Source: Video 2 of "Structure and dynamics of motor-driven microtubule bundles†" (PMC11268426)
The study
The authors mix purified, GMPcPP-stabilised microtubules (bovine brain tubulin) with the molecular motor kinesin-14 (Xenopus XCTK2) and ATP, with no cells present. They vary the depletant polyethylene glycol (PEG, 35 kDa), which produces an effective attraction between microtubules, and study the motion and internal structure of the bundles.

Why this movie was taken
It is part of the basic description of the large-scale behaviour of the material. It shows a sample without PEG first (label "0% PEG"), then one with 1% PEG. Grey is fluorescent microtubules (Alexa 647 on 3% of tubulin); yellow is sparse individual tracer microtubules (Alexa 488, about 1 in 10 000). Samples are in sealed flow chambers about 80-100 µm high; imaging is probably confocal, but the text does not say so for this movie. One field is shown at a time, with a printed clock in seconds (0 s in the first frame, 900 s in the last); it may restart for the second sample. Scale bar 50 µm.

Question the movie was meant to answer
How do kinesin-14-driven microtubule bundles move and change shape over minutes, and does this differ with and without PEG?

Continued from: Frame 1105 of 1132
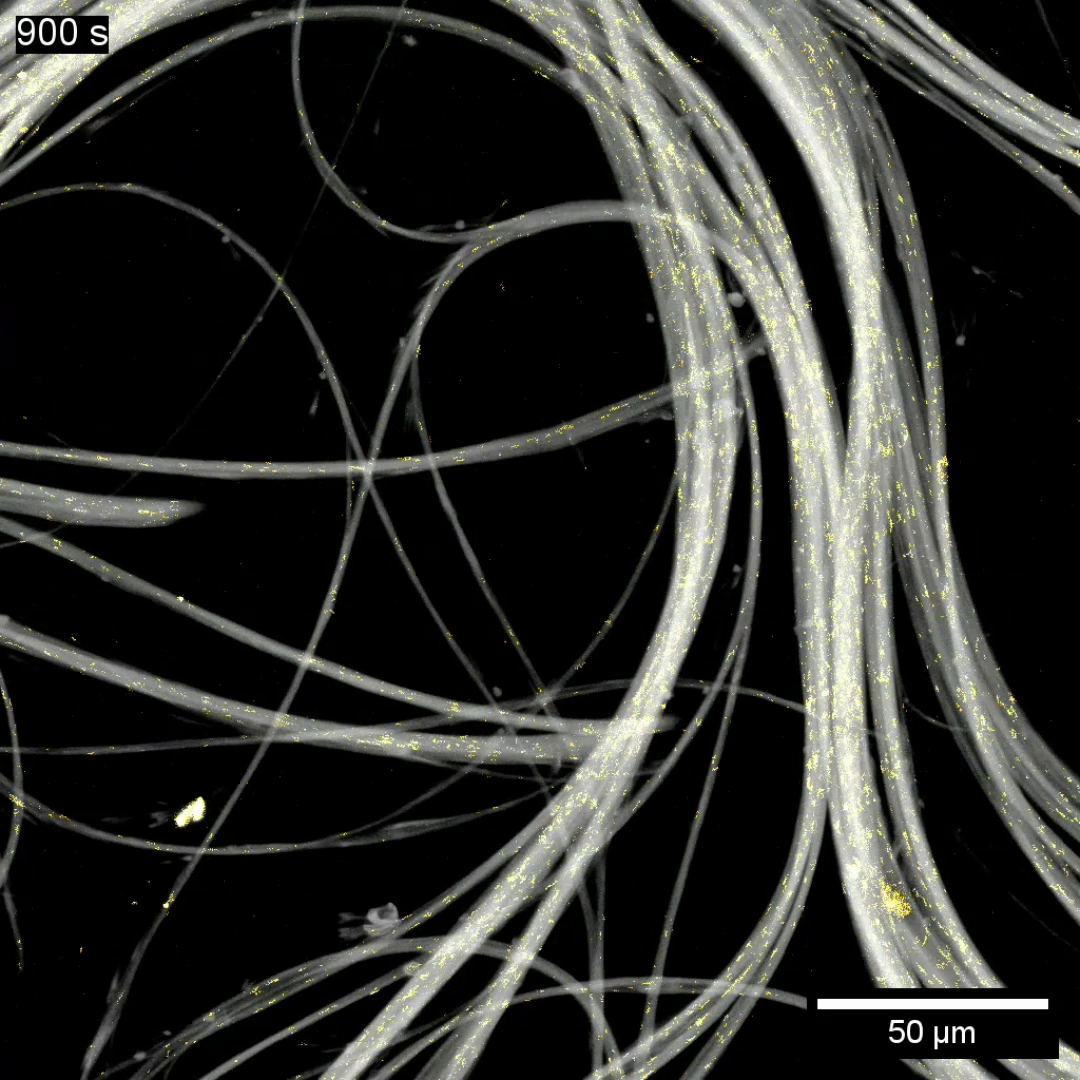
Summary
Kinesin-14 crosslinks stabilised microtubules into bundles and keeps bending and stretching them, probably by sliding antiparallel filaments. Without PEG (0–2520 s), bundles were already present at 0 s. From 0 to 480 s, cables moved in opposed directions at up to about 6 µm per minute, while one strand peeled off the wide cable; later the lower cables reached about 8 µm per minute. Hairpins and the S-bend advanced, as expected if added length buckles confined bundles. From 1200 to 2520 s, two tracer clumps on the lower cable separated from about 52 to 99 µm, with graded movement of the tracers between them from 1440 to about 2160 s, the best evidence of internal extension. Many bundles vanished together in the last PEG-free image (2520 s), most likely because part of the imaged depth was lost.

In the separate 1% PEG sample (0–900 s), the arch bowed outward at about 6–10 µm per minute around nearly still regions, and the diagonal cable below it stretched by about 30% in the first 600 s. More bundles appeared from about 400 s, probably by entering the imaged depth, and the steep cable bowed sideways late on. Neither network ran down.

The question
The movie shows clearly how bundles move: over minutes they bend, extend, fold, split and slide across one another in both samples (frames 142–712 and 865–1105). It only partly answers whether PEG matters, and what it shows is mostly similarity. PEG was not needed for bundling, and 1% PEG neither jammed movement nor stopped splaying. Cables stretched at about the same fractional rate (frames 382–712 and 865–1015). Top speeds were similar or slightly higher, and typical movement was faster with PEG (about 5–7 against 2–4 µm per minute), largely because much of that field rose together. The PEG field had broad arcs with few tight hairpins (compare frames 382 and 955). But these are single fields from separate samples, lasting 2520 and 900 s, with forces from outside the field and depth changes unresolved, so the differences cannot be assigned to PEG. Images 100–120 s apart also cannot show how filaments slide inside a bundle. The study's other movies do: their captions report that bleached lines split without PEG but not at 1% PEG, where tracers still extend but stutter.

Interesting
First, stretch was spread along cables and ran at about 0.0005 per second in both samples: the PEG-free lower cable held that rate for 22 minutes, and the diagonal PEG cable averaged it over 10. This suggests sliding distributed along the bundle, little changed by PEG at this scale. I am fairly confident of the rates, less of the cause, since pulling on the ends could contribute. Test: track many tracers in three dimensions, or bleach stripes across cables while varying ATP.

Second, crossing cables slipped past one another and cables splayed even with PEG, so motors and depletion may hold aligned filaments well but crossing bundles poorly. I am fairly confident of the separation, less of the cause. Test: image fluorescent motors at crossings in three dimensions, and vary PEG and motor concentration.

Third, no asters were evident; even the bright V-shaped tip at 1200–1920 s had two arms, as a fold would. This matches human kinesin-14, which bundles and slides GMPcPP microtubules but focuses them into asters only when free tubulin or artificial clustering gathers the motors (PMC6037785). The absence is fairly clear in these fields; that XCTK2 obeys the same rule here is a guess. Test: add unpolymerised tubulin with a polymerisation blocker, or clustered motors, and look for focused ends with polarity-marked filaments.

